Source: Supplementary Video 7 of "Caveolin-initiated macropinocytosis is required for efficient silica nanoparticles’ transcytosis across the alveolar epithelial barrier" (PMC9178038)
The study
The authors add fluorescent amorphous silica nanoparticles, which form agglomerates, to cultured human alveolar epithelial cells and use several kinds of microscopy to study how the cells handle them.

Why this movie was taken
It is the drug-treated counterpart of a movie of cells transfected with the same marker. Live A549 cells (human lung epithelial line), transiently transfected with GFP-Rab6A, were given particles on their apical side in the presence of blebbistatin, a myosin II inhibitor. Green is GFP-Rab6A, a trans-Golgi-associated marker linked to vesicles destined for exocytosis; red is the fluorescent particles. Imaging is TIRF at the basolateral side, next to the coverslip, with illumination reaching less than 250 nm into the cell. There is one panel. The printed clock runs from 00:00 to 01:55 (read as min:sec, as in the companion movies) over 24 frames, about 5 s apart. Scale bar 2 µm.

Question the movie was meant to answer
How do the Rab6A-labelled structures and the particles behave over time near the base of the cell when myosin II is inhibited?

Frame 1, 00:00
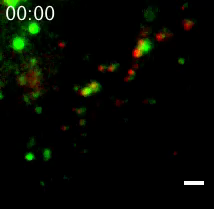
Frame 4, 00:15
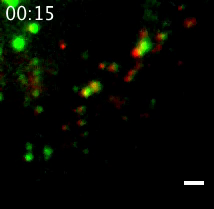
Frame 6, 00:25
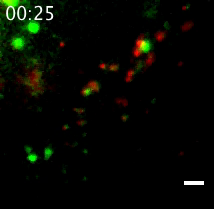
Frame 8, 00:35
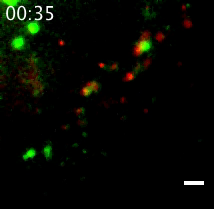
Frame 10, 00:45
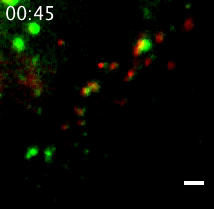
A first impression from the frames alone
The immobile round Rab6A-channel bodies may be something other than Rab6A carriers, possibly drug precipitate or autofluorescent organelles. Seen: two nearly circular bodies about 1.2 µm across keep their shape, brightness and place to within about 0.1-0.2 µm for 115 s, while smaller Rab6A structures around them bud, move and vanish. They form no tubules or lobes, and their Rab6A-channel signal does not follow the dip seen in neighbouring structures. They look saturated, so modest bleaching would be hidden. Established: blebbistatin is poorly soluble, is itself fluorescent and can form fluorescent aggregates; lung epithelial cells also hold autofluorescent lysosome-related bodies. Inference: the bodies may be blebbistatin aggregates, lamellar-body-like organelles or overexpression aggregates. If so, their stillness says nothing about myosin II and should not count as arrested exocytosis.

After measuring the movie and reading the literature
Overexposure hides brightness changes in two still bodies
Two bright round bodies in one drug-treated cell do stay put for two minutes, but overexposure hides that their brightness changes, and the movie alone cannot show whether they are the labelled Rab6A protein, drug clumps or natural cell glow.

The tests that would identify these bodies are missing: there is no untransfected drug-treated cell, no matched vehicle field, no photobleaching, lifetime or counterstain. Their identity is therefore undecided.

What can be checked is the behaviour of two round bodies in one blebbistatin-treated A549 cell expressing GFP-Rab6A. Both (2 of 2) stay within 0.23 µm for 115 s, while the same tracker follows neighbours over 0.7-1.1 µm. A particle-paired body is similarly still, and body A's slow shift is about the field drift.

The constant brightness is a clipping artefact in 2 of 2 bodies. Centres sit at 255. In frames 6-15 the unclipped rim of A falls to 0.77 and that of B rises to 1.16. A follows the summed green signal (r = 0.92; 0.84 against the distant right half, above all circular shifts). B runs opposite (r = -0.77), but against the right half its -0.58 is matched by chance shifts. So the first reader's claim that they ignore the dip is wrong for A and right for B. The dip is not cell-wide either: summed green, haze and body D dip, whereas E, F, the corner body and the fitted flux of C do not. Red does not dip. Focus or green illumination may be the cause; untested. Lack of bleaching says nothing, because nothing bleaches.

On identity, GFP-Rab6A membrane is my best guess (about 60%). Saturated Rab6A-channel globes occur in the one drug-free Rab6A movie, but those are larger, mobile and particle-paired, so they are a weak comparison. Fluorescent blebbistatin precipitate is a published hazard (PMC4886532), but the listed 2 µg/ml, about 6.8 µM, is just under the reported solubility of 7-20 µM. Against my reading, A and B have a higher red/green ratio than E and F, which could mean broad emission, or only colour coding and bleed-through. Autofluorescent organelles and protein aggregates remain open.

For the paper the consequence is small: Fig. 6D,E include both bodies, but Fig. 6F tracks three particle-associated pairs and neither of these. The advice not to count them as arrested exocytosis is reasonable, and the plotted tracks already omit them. Blocked Rab6 carrier fission (PMC5665954) is a possible but untested origin.

Verdict: stillness confirmed, constancy refuted as clipping, identity cannot be told; drug precipitate unlikely but not excluded.

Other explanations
1. Blebbistatin aggregate (about 10%). For: aggregates are highly fluorescent, stick to surfaces and disturb the GFP channel (PMC4886532); drug present; higher red ratio; still, no particle partner. Against: Methods list 2 µg/ml, about 6.8 µM by my arithmetic (MW 292, from general knowledge), just under the published solubility of 7-20 µM; precipitation is described above 10 µM, slowly over hours at the usual 50-100 µM, while pretreatment was 30 min. Assumed: the TIRF movie used that dose. No such body appears in the dark right side of this one field; I cannot say whether that area is free of cell.
2. Autofluorescent lamellar body or lysosome (about 13%). For: round, quiet, higher red ratio. Against: they are among the brightest objects in a GFP-transfected cell at 100 ms exposure. None seen in 4 frames viewed of the WGA movie 5, but that is another cell type and label. Two searches found no A549 measurement.
3. Non-functional GFP-Rab6A aggregate (about 12%). Inseparable here from a membrane body.
4. Something else, such as green-bright debris (about 5%).
Display clipping explains the apparent constancy in 2 of 2 bodies; it does not explain the stillness, because centroids from clipped-Gaussian fits give the same spread.

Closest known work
Nearest: PMC4886532 (opened, passages). Same: the hazard itself, fluorescent blebbistatin precipitates disturbing GFP-channel imaging of live cells. Differs: 20-50 µM and longer exposure, HeLa and zebrafish. Left as new: only that two unidentified bodies in this one movie are clipped and not constant.
PMC5665954 (opened, passages): para-nitroblebbistatin/blebbistatin blocks GFP-RAB6 carrier fission and gives membrane tubes with RAB6-positive bulges; no round still bodies in the passages read.
PMC6605799 (opened, passages): peripheral RAB6 structures near focal adhesions, and RAB6 carriers by TIRF; no 1 µm still bodies in the passages read.
PMC7710357 (opened, one passage): nothing relevant. PMC5474736: abstract only, not opened.

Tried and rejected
Bleaching as discriminator: nothing in the field bleaches. Red/green ratio as spectral test: higher in A and B, so it runs against my reading, but clipping, colour coding and frame-to-frame fluctuation make it unreadable. A cell-wide green dip: my earlier wording, withdrawn because C (fitted flux), E, F, B and the corner body do not dip. Static Rab6A structures in control movie 6: seen by eye, but the centroids mixed objects, so no claim. Movies 3, 4, 5, 8 as controls: different labels, edge filter in movie 3. Repeated or spliced frames: none.

